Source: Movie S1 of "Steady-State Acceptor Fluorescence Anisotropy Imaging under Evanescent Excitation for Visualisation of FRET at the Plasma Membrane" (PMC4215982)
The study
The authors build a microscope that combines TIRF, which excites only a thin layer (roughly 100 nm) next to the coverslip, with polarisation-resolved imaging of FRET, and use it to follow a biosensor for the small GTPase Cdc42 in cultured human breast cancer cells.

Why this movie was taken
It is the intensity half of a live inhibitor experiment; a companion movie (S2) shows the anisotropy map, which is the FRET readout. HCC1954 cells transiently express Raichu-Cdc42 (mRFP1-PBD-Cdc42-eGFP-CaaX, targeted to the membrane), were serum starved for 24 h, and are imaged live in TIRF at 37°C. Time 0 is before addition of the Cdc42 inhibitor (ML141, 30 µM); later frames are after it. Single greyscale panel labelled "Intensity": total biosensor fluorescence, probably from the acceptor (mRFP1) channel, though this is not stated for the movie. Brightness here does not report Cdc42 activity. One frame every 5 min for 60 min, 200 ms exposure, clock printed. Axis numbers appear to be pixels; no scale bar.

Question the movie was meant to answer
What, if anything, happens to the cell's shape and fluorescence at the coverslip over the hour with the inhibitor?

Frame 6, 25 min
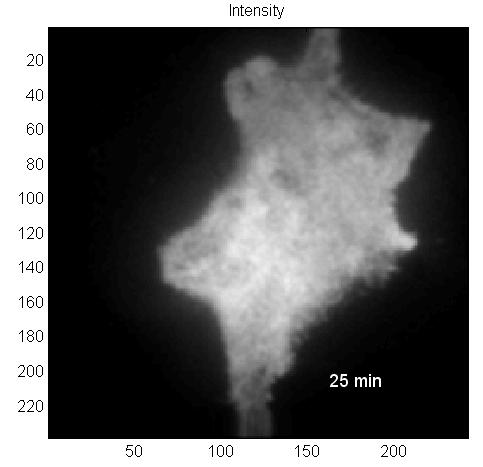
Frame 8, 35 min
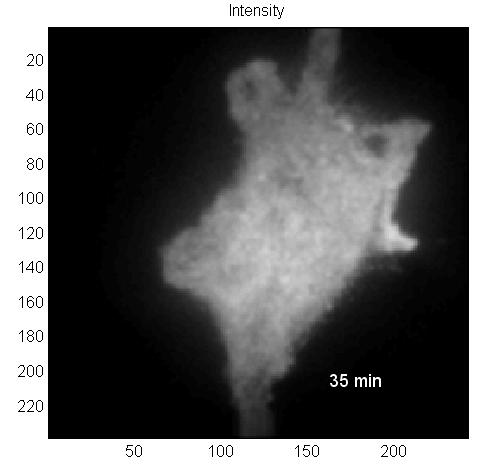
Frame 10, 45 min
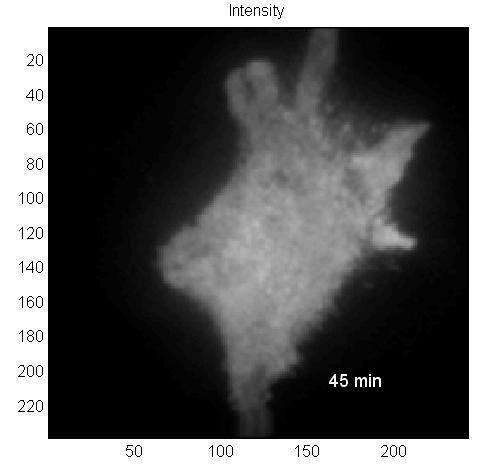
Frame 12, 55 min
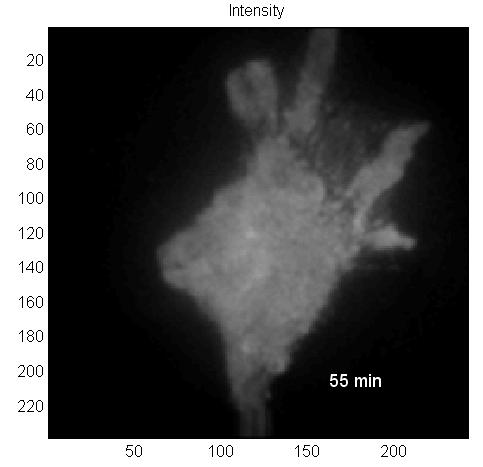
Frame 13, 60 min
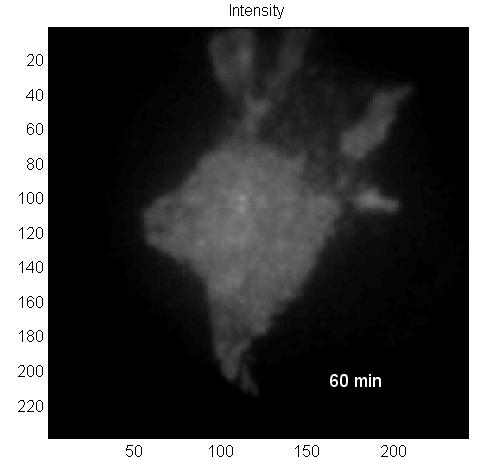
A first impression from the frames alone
Contact is lost behind the rim and at the necks, while outer tips stay in place. Seen: the cell does not simply peel inward from its outermost edge. By 35 min a dark line runs behind a bright band along the concave edge between the two corners. The gap opens behind a surviving rim that gives way at 40 min. From 50 min the lobe and arm darken at their bases, while the lobe's far end holds through 55 min. The two corner tips keep their spacing through 60 min. Established: TIRF darkening can mean lifting or thinning, and tension between fixed adhesions can pull membrane off the glass. Inference: one mode of inside-out de-adhesion may operate at all these sites, with peripheral adhesions outlasting the cortex-to-substrate contacts behind them.

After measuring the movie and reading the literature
Cell edges pull inward between pinned tips
In one drug-treated cell, contact with the glass is lost mainly from free edges inward while the outer tips stay put; an inside-out loss of contact was not shown, apart from one faint line whose meaning is open.

In 1 cell from 1 recording, does contact go from the inside out while peripheral tips hold? Height, adhesions, faster frames and a vehicle movie are all missing, so mechanism and drug cause are untested.

Part of the observation stands. A dark line lies behind a bright band on the concave edge at 35 min (0.88 of core, against 1.00 inside and 0.98 in the band), well beyond 3 control edges, and it persists at 40 min. The two corner tips keep their spacing in 13 of 13 frames. At 2 of 2 necks the base dims relative to the far end by 55 min, slightly at the lobe and clearly at the arm.

The inference fails where order can be read best. At the gap/arm edge the rim goes at 35 min, the hole at 45-50 min and the strip further in at 50 min. The hole predates the inhibitor, in the movie and in Figure 7A, so it does not open behind a surviving rim. Median depth of loss there advances from 8 to 62 px between 35 and 55 min, and loss away from any edge is 0-4.8% at thresholds 0.9-0.6 and 13.7% at 0.5. The S2 mask, same cell, erodes in the same order.

Some measurements lean the other way. At the right concave edge isolated loss is 7.5-21.5%, and 100% (41 px) at the strictest threshold; the shell 5-10 px deep dims more than the outermost. A simulated pure retreat of the blurred edge gives the same dip and some such patches, so these do not decide the order. The lobe-arm neck has up to 13.9%. Nor can the loss map find a line only 12% deep except at its loosest threshold. The line itself dims only about 5% more than its interior neighbour between 30 and 35 min, and the band dims less than either, so it may be a fold, bundle or bright rim.

The best reading, by inference, is ordinary retraction of free edges between pinned tips, with tails and a mesh resembling retraction fibres. The nearest opened paper describes inward-curved edges between adhesion sites (PMC8391736); retraction fibres at retracting edges are also described (PMC4766498).

The source paper mentions shape change in one sentence and shows the end state in Figure 7A; Table 4 gives only anisotropy. What remains new is at most one faint line at one edge of one cell.

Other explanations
1. Inside-out de-adhesion as one mode at all sites (first reader): about 5%. For: dark line; bases dim more than far ends. Against: gap/arm order; isolated loss there 0-4.8% at thresholds 0.9-0.6, where a 50%-deep synthetic band scored 100%. The map is blind to weak lines: a 12%-deep synthetic line is found only at threshold 0.9.
2. Local lift behind the rim at the right concave edge only: about 10%. For: line depth about 5 times or more that of 3 control edges. Against: the line dims only about 5% more than the interior from 30 to 35 min, and no isolated loss is mapped there at 0.9 at 35 min.
3. The line is a fold, taut edge bundle or brightened rim, with no contact lost: undecided against rival 2, and compatible with the main explanation. For: the band dims less than the interior. Against: no actin or height image.
4. Focus, illumination or bleaching artefact: about 5%. For: the view jumps and overall dimming. Against: local ratios change within frames, and no jump occurs from 25 to 55 min.
5. Light or vehicle effect instead of drug: cannot be excluded as cause; the paper gives DMSO anisotropy but no DMSO cell shape.

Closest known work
Nearest, PMC8391736 (passages opened): U2OS cells on micropatterns form inward-curved actin arcs between adhesion sites, explained by line tension against surface tension. Same: concave free edges spanning fixed points. Differs: patterned substrate, shape analysis, no ML141, no membrane TIRF.
PMC4766498 (passages opened): REF52 edge retraction with retraction fibres. Differs: stimulus, and its adhesions slide inward whereas these tips hold.
PMC2684528 (passages opened): edge shrinkage to polygonal cells with edges supported by actin bundles and focal adhesions. Differs: Nudel or FAK perturbation.
PMC4910015 (passages opened): mitotic edge retraction with retraction fibres. Differs: mitosis.
Searches on ML141 retraction and TIRF detachment: no listed title or opening described inside-out loss. Left as new: only the unexplained dark line, in 1 cell.

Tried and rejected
- Isolated-patch fraction as proof of order at the right concave edge: rejected, because pure retreat also makes isolated patches there (for example 186 of 189 px in one step).
- The pooled isolated fraction (1-2.4% at 0.9-0.7, 4.9% at 0.6, 12% at 0.5) hides sector differences; replaced by sector values.
- Template tracking of spike and lobe failed in some frames (frames 5, 6, 13); left-corner alignment and thresholded tips used instead.
- Frames before 25 min as brightness reference: rejected, illumination changes at the jump.
- Lower-right edge depth sequence is not monotonic (10, 16, 8, 12, 23 px), so not counted for the order.
- Shells beyond about 30 px at the gap/arm edge mix in the gap corner.
- S2 as a repeat: same cell.

